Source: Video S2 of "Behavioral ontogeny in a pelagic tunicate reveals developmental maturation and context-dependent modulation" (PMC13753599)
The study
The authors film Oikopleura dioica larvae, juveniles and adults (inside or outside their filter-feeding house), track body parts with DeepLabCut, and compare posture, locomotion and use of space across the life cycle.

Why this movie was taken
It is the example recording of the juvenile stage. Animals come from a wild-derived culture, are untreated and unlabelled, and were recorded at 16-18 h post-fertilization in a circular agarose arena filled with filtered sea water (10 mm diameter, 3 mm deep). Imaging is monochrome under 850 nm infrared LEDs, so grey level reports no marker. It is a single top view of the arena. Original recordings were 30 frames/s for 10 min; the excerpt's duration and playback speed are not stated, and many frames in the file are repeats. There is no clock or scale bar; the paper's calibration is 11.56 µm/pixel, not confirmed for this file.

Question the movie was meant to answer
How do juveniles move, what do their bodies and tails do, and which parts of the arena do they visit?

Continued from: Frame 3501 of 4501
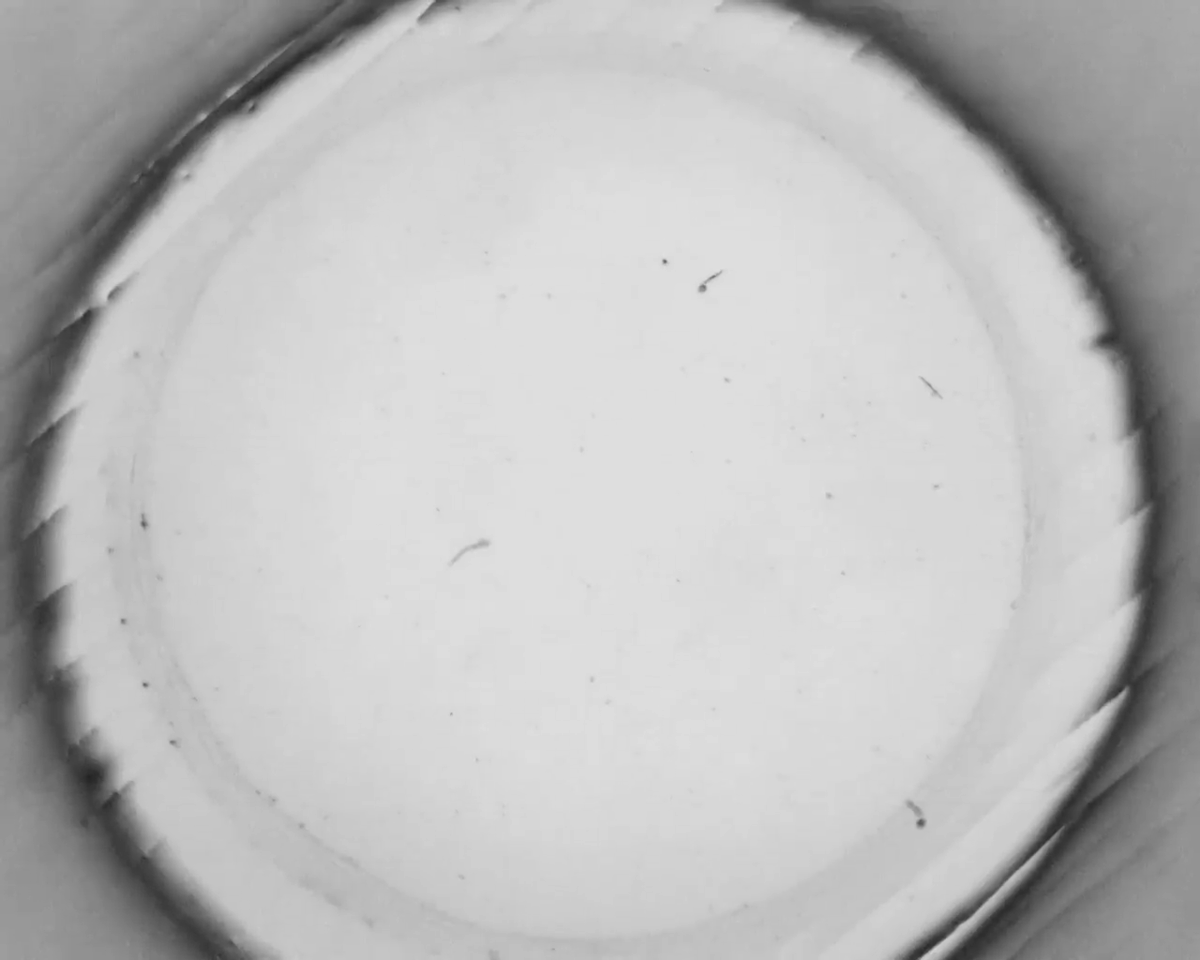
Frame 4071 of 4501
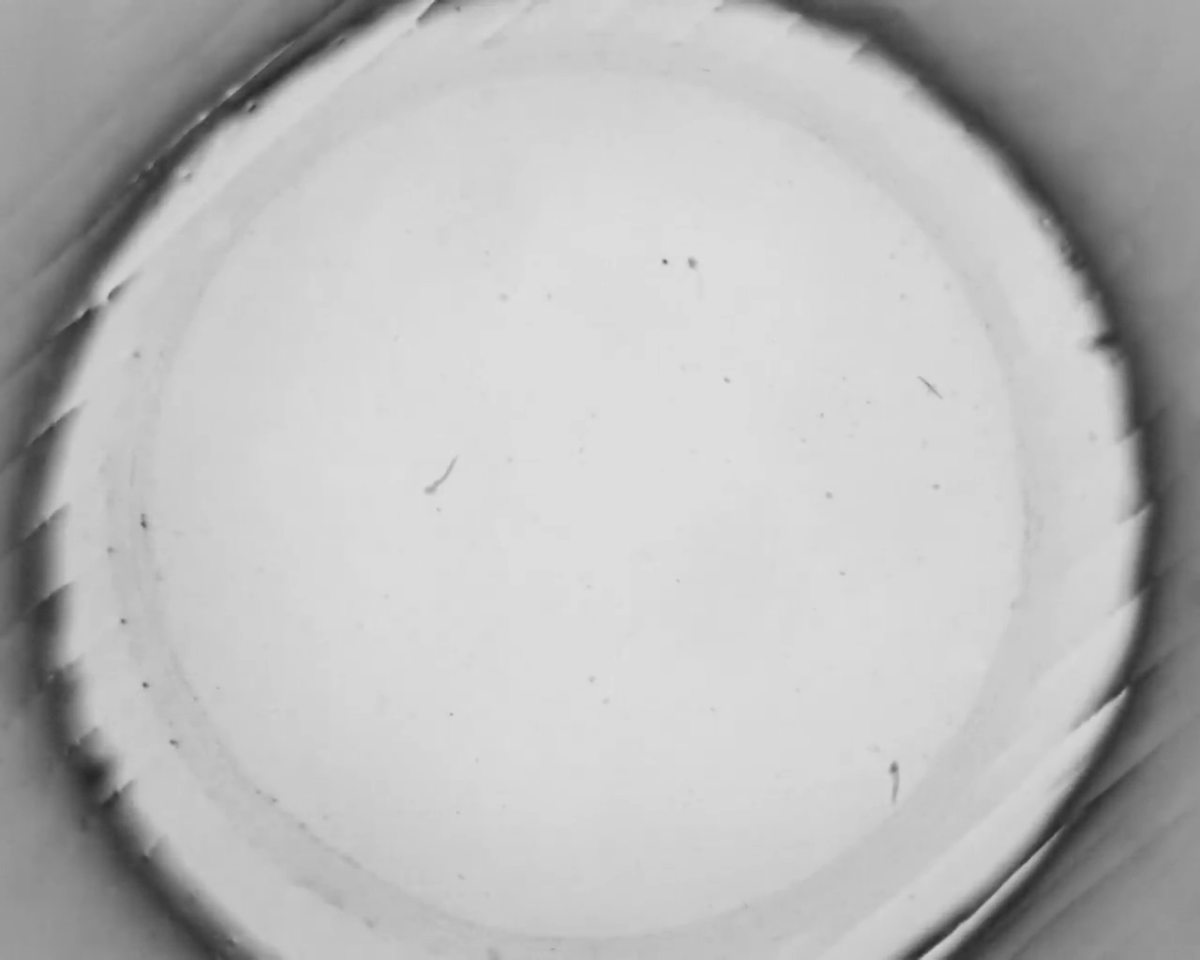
The juveniles keep cycling between brief bouts and slow tilting at rest, and all five bouts here are separate in time: lower, long-bodied, upper, long-bodied, lower. That is what independent internal triggers would give.

The lower juvenile travels about 1.3 mm further along the wall and appears with its tail hooked. The hook then opens within about 8 frames while its trunk hardly moves, probably as one-sided muscle contraction relaxes and the notochord straightens the tail. Over the following rest its tail curves, shortens and disappears from view and its body becomes a dark, round spot, as before. Gravity probably tips a denser trunk downward. It then swims about 1.5 mm back, just off the wall, tail extended again.

The upper juvenile loses sight of its tail while its trunk stays put, swims a loop of about 1.5 mm that moves it only 0.3 mm and brings the tail back into view, then fades to compact again. The long-bodied one swims about 1.7 mm to land 0.6 mm away, rests gently curved, then moves 1.2 mm, almost reversing direction. It never becomes compact, so tipping differs between animals.

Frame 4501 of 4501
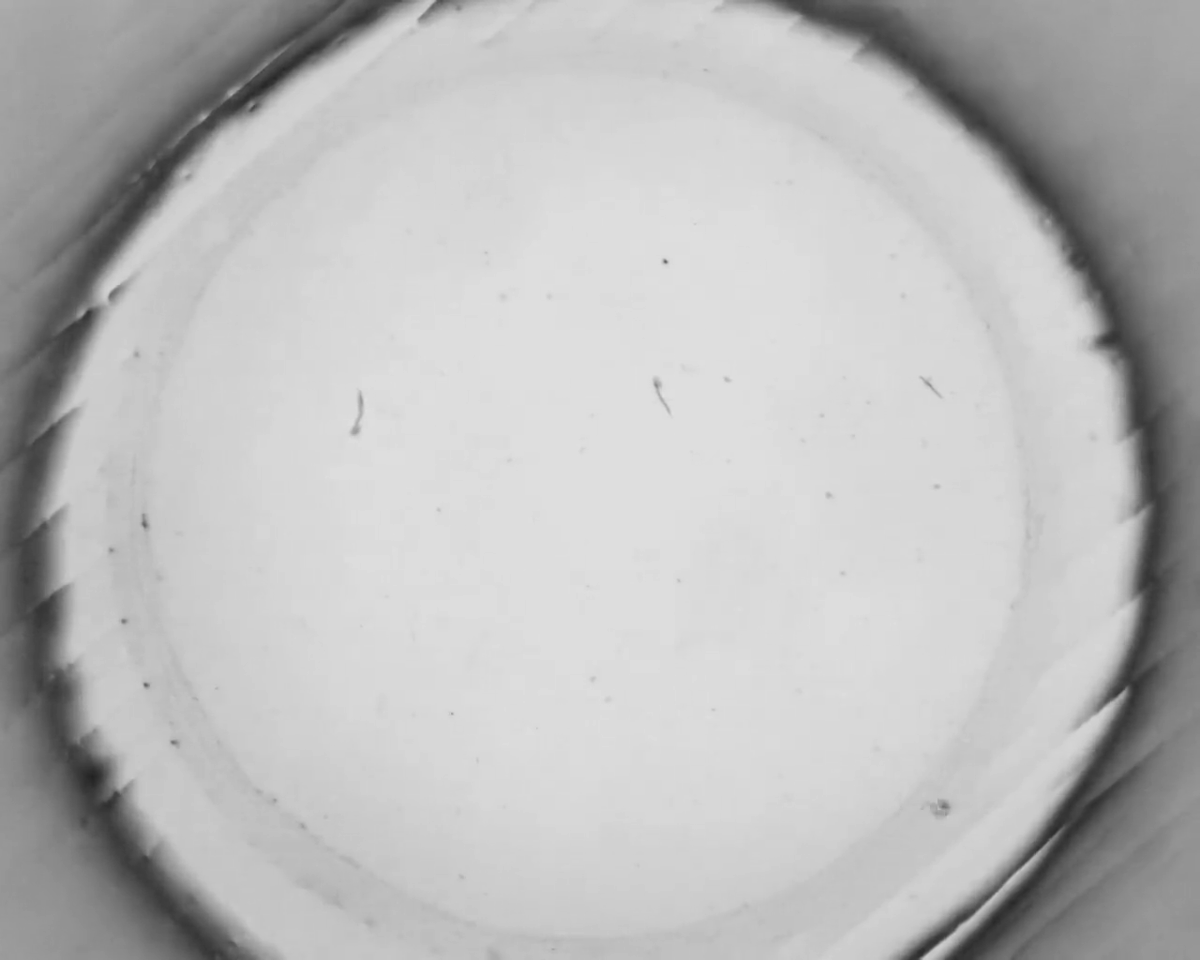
The juveniles end as they began, alternating quiet rests with brief bouts, and all four bouts here are separate in time: upper, long-bodied, upper, lower. This is again compatible with independent internal triggers.

The upper juvenile swims about 1.9 mm but lands only 0.4 mm away and rests compact, then swims about 1.6 mm, hooked on the way, and stops about 1 mm from its start with its tail nearly straight, probably because the muscle bands relaxed and the notochord recoiled. The long-bodied one rests gently curved, then swims about 2 mm and settles 1.2 mm away after turning some 30°, a straighter swim than most of its earlier loops.

The lower juvenile's tail fades and shortens, then darkens again with a slight arch while its trunk barely moves, so resting tilt can reverse before the animal becomes compact. In the last few frames it appears about 0.6 mm closer to the wall, curled into a pale, uneven mass. It was at rest with a plain trunk and tail only about 8 frames earlier, so this is most likely a strong tail bend caught mid-bout.

Only this animal reached the margin; the other two never came within about 1 mm of the floor's edge. No house was recognisable and no beat rate was resolved.

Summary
The three juveniles swim by switching an intermittent tail motor on and off. Side muscles probably bend the tail under nervous control, and the elastic notochord probably re-straightens it as each bout ends. No clock is shown, so times are frame numbers. The long-bodied juvenile fired 17 bouts, about one every 250 frames and each lasting about 16-40 frames. Most were loops of 2-3.5 mm that landed within 0.7 mm of the start (73-105, 601-633, 1857-1889); its last two relocated it about 1.2 mm each. The upper juvenile also often looped, whereas the lower one made more direct swims of about 1-2.4 mm. By 891 the lower juvenile's compact form proved to be a matter of orientation, probably through slow tilting. It reached the margin by 1981, left by 2661, returned by 2931 and moved along the wall before 4071. Bouts of different animals sometimes overlapped (329-369, 601-649, 1361-1409), but about as often as chance predicts, so no shared trigger is needed. At 4501 the long-bodied and upper juveniles lay extended in open water, while the lower one was curled mid-bout at the margin. No house was recognisable.

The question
The movie answers partly. Juveniles move in brief bouts with S- and C-shaped bodies, travelling roughly 1-3.5 mm, separated by rests that fill about 90% or more of the file. They leave most bouts nearly straight, curve the tail slowly at rest (3337-3577), and may tilt (891, 961, 2791). The long-bodied and upper juveniles stayed at least 1 mm inside the floor's edge, whereas the lower one used both open water and the margin (1981, 2931-4501). Three animals cannot establish a wall preference. Tail-beat rhythm and depth are unresolved, and unknown playback speed prevents reliable speeds or rest durations. Without larvae and adults, this movie alone cannot show what is specific to juveniles.

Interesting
1. Resting tilt is reversible and differs between animals: the lower and upper juveniles repeatedly lose sight of their tails after a bout (41-121, 1129-1401, 3497-3641), whereas the long-bodied one keeps a length near 0.56 mm at rest and never becomes compact. Trunk density, house-rudiment weight, buoyancy or statocyst-guided posture could explain it. I am fairly confident of the tilt but not its cause. Side-view filming of active and anaesthetised animals would separate passive from muscular tilt.

2. The tail curves slowly during rest. The long-bodied juvenile's curvature rose in all 16 rests between its bouts, on average from 0.035 to 0.087 of body length, without shortening. A relaxed notochord alone should not do this, so slowly rising one-sided muscle tone is plausible, perhaps as preparation for the next bout. Confidence is high for the curving and low for the cause; muscle calcium imaging could test it.

3. Looping bouts waste displacement: the long-bodied juvenile often swam ten or more times farther than it moved. This could keep an animal searching the same water, or reflect an asymmetric beat or swimming near the floor. Confidence is high for the loops and low for the reason; filming in deeper water with more animals would decide.

